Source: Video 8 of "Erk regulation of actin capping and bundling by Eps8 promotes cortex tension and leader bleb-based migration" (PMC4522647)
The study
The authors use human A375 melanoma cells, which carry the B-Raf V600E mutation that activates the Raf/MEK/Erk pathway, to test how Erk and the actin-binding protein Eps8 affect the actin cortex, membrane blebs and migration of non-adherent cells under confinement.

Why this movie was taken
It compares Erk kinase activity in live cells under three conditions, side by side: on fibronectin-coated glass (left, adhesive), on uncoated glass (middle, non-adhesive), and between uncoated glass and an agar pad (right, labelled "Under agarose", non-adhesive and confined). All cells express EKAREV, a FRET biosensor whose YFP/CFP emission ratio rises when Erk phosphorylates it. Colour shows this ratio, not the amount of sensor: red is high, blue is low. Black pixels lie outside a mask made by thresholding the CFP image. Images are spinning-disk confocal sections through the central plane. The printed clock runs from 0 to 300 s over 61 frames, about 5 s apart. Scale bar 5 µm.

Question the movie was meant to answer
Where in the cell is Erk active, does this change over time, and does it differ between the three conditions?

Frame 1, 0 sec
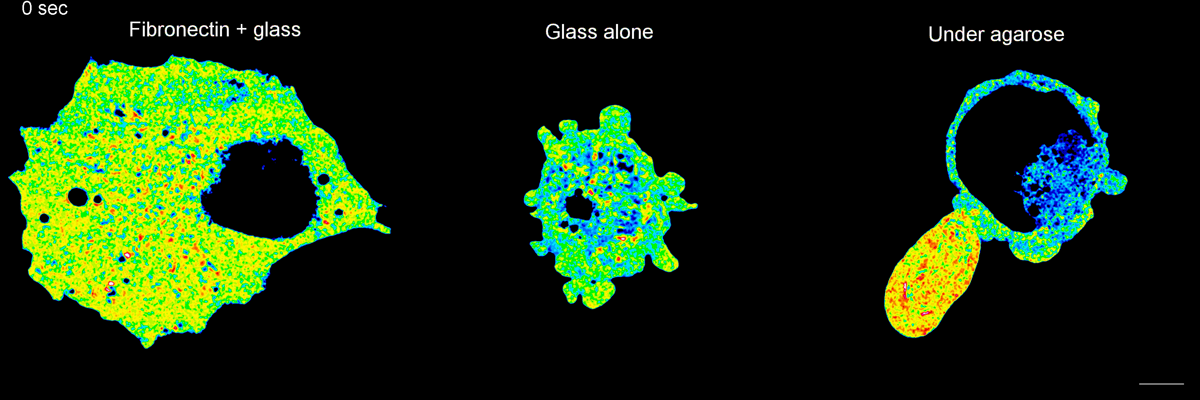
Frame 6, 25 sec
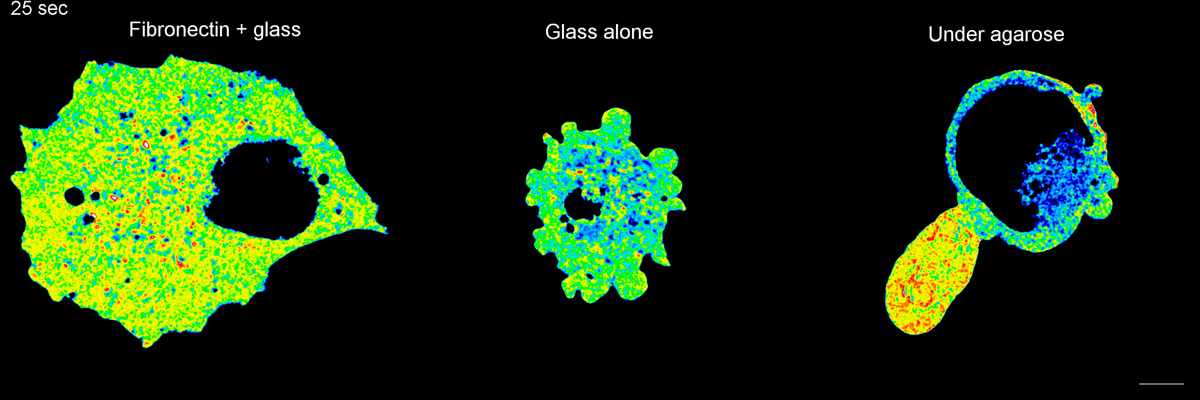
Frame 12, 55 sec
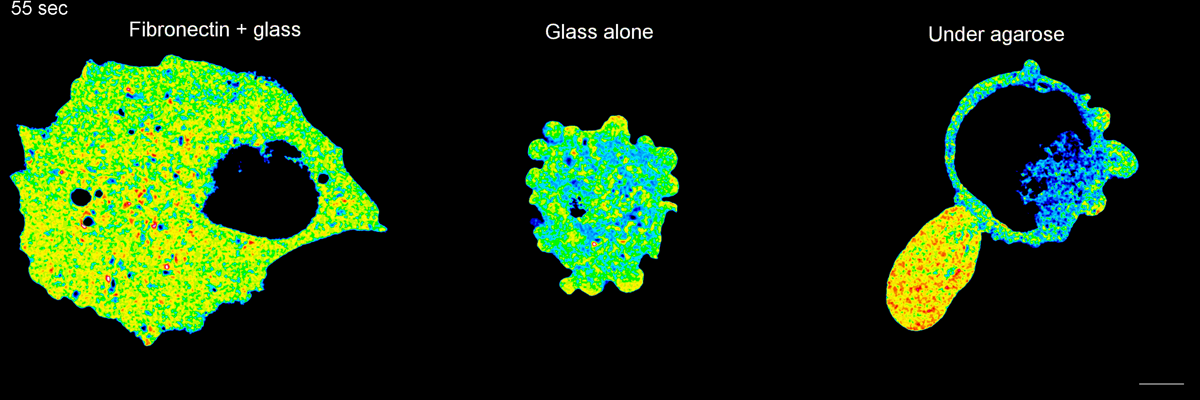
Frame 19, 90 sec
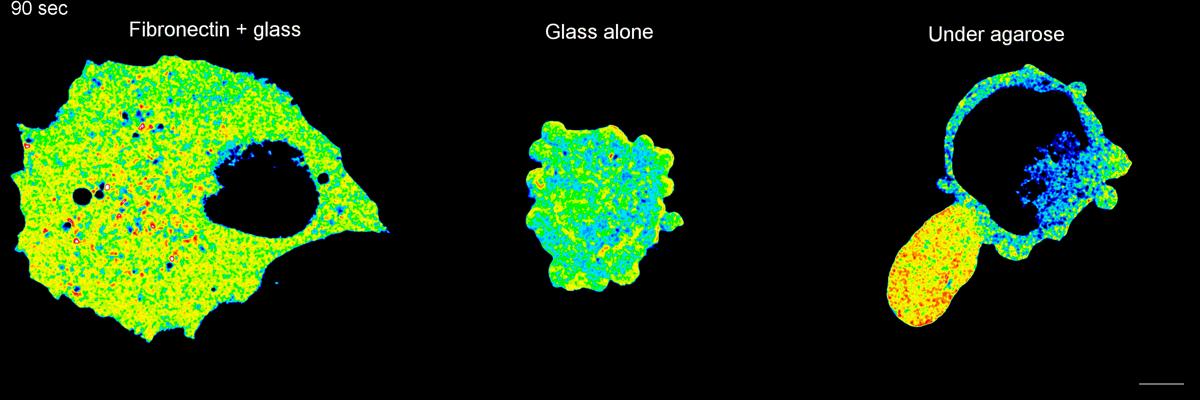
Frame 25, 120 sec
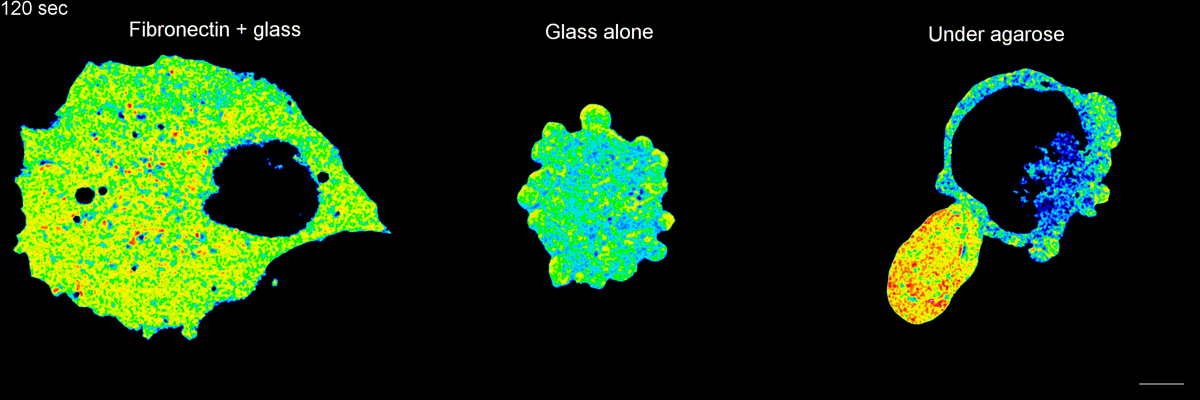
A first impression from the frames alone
The large bleb may be a closed or nearly closed compartment, not just an extension with slow mixing. Seen: the Erk ratio steps sharply at the neck in every sampled frame. The bleb changes shape without visibly draining into the body, and its edges do not flicker when the body margin reads very high at 210 s (frame 43). Established: cytosolic protein mixes across a few micrometres in seconds if the path is open. Inference: the neck may be so constricted, or so packed with cortex, that cytoplasm hardly passes. At the extreme the bleb could be close to a separate cytoplast. High activity could then be a trapped state in cytoplasm that has B-Raf signalling but fewer opposing phosphatases, needing no local activator. A single plane cannot show whether the neck is open.

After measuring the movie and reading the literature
Narrow neck isolates the bleb: already reported
The large bulge on one squeezed melanoma cell keeps a different signalling state from the rest of that cell for five minutes, and the authors already proposed, and tested in one filmed cell, that its narrow neck slows the exchange of contents.

What cannot be tested comes first. No tracer was followed in the cell of Video 8, and there is no z-stack, neck severing or phosphatase measurement, so closure and its consequences cannot be judged in this cell.

What is seen: in this one cell the large bleb reads higher on the Erk sensor than the body in 61 of 61 frames, by 3.3 to 4.4 colour levels. The step at the neck is positive in 61 of 61 frames and above one level in 54; its median is 1.98, against zero inside the bleb, but single frames overlap the noise. The bleb rounds up while its sectional area stays constant. The frame 43 argument is weak: the bleb rim brightens too, less than the body's, and the body flash is a single frame that fits motion between sequential exposures.

The source paper asked whether the neck restricts exchange and did the test the reader proposed: photoconversion of soluble mEos2 (Video 9, Fig 8H). I measured that cell. Converted protein evens out inside the bleb in about 5.5 s, yet the bleb stays far brighter than the body at 10 s, and the body never gains. Total signal falls 62%, so most fading is probably bleaching. The fitted exchange time runs from unmeasurable to 24 s depending on assumed baseline bleaching, and one setting gives an impossible negative rate. The paper's 'before equilibrating with the cell body' is not shown within the 10 s filmed.

Complete closure is disfavoured in that cell: a stalk at the neck is brighter than both flanks in 73 of 73 post-pulse frames, and body signal stays highest near the neck. Neither proves flow; blur or stray conversion light could contribute. Narrow necks appear in 4 of 4 other movies (Fig 1), but exchange was measured in only one cell. A slow, open connection is the best reading.

Cause is untested. A barrier preserves a difference but cannot make one. The paper finds Erk, MEK and B-Raf no more enriched than EGFP and calls the mechanism unclear. Optics may contribute: the lowest readings are perinuclear, and rims stay red 30-45 min after U0126.

The diffusion barrier and trapping stand in the paper's abstract, a Results heading and the Fig 8 title. Later papers I read in part concern receptors, neck actin or bleb protein complexes. The finding is the paper's own; what is left is a small note on how far Video 9 supports its wording.

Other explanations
1. Complete closure, near-cytoplast: about 10%. For: no body gain in 10 s, constant bleb area. Against: stalk in 73 of 73 frames and lasting near-neck excess, both in another cell. A solid cortex-filled stalk is not excluded.
2. Exchange within seconds, with strong local kinase/phosphatase difference: about 12%. For: small blebs also read high in the paper; fits with fast baseline bleaching allow about 24 s. Against: bleb mixes in 5.5 s but does not equalise with the body by 10 s.
3. Largely optical (organelles, autofluorescence, thickness, sequential exposure): about 8% as the whole explanation. For: lowest readings are perinuclear; rims stay red 30-45 min after U0126. Against: cytoplasm just across the neck is also lower; U0126 lowers the body reading.

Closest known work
PMC4522647 (source; passages read): same movie, same idea, same test. Left over: only the quantitative note that Video 9 shows no body gain or equilibration by 10 s.
PMC13364714 (passages read): EGFR-GFP recovers very slowly after whole-bleb bleaching in leader blebs; a membrane receptor with CD44, not cytosol at the neck.
PMC8253594 (passages read): myosin and cofilin-1 at leader bleb necks, long necks without ADF/cofilin; no transport result in the passages returned.
PMC13083957 (passages read): calcium and proteins compartmentalised in expanding blebs, by cytoplasmic mesh and complex size.
PMC10753850 (listing only): commentary on blebs as signalling hubs.

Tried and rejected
Bleb fading in Video 9 as proof of escape: rejected, the body fades too. Early red signal in the far body as leakage: unlikely, since it is present at 0.2 s about 30 um away while mixing inside the bleb takes 5 s; stray 405 nm light is more likely (inference). A precise exchange constant: rejected, it depends on assumed baseline bleaching. Neck width from the Video 8 mask: rejected, it measures a contact line. A sharp step in every single frame: rejected after the within-bleb control.

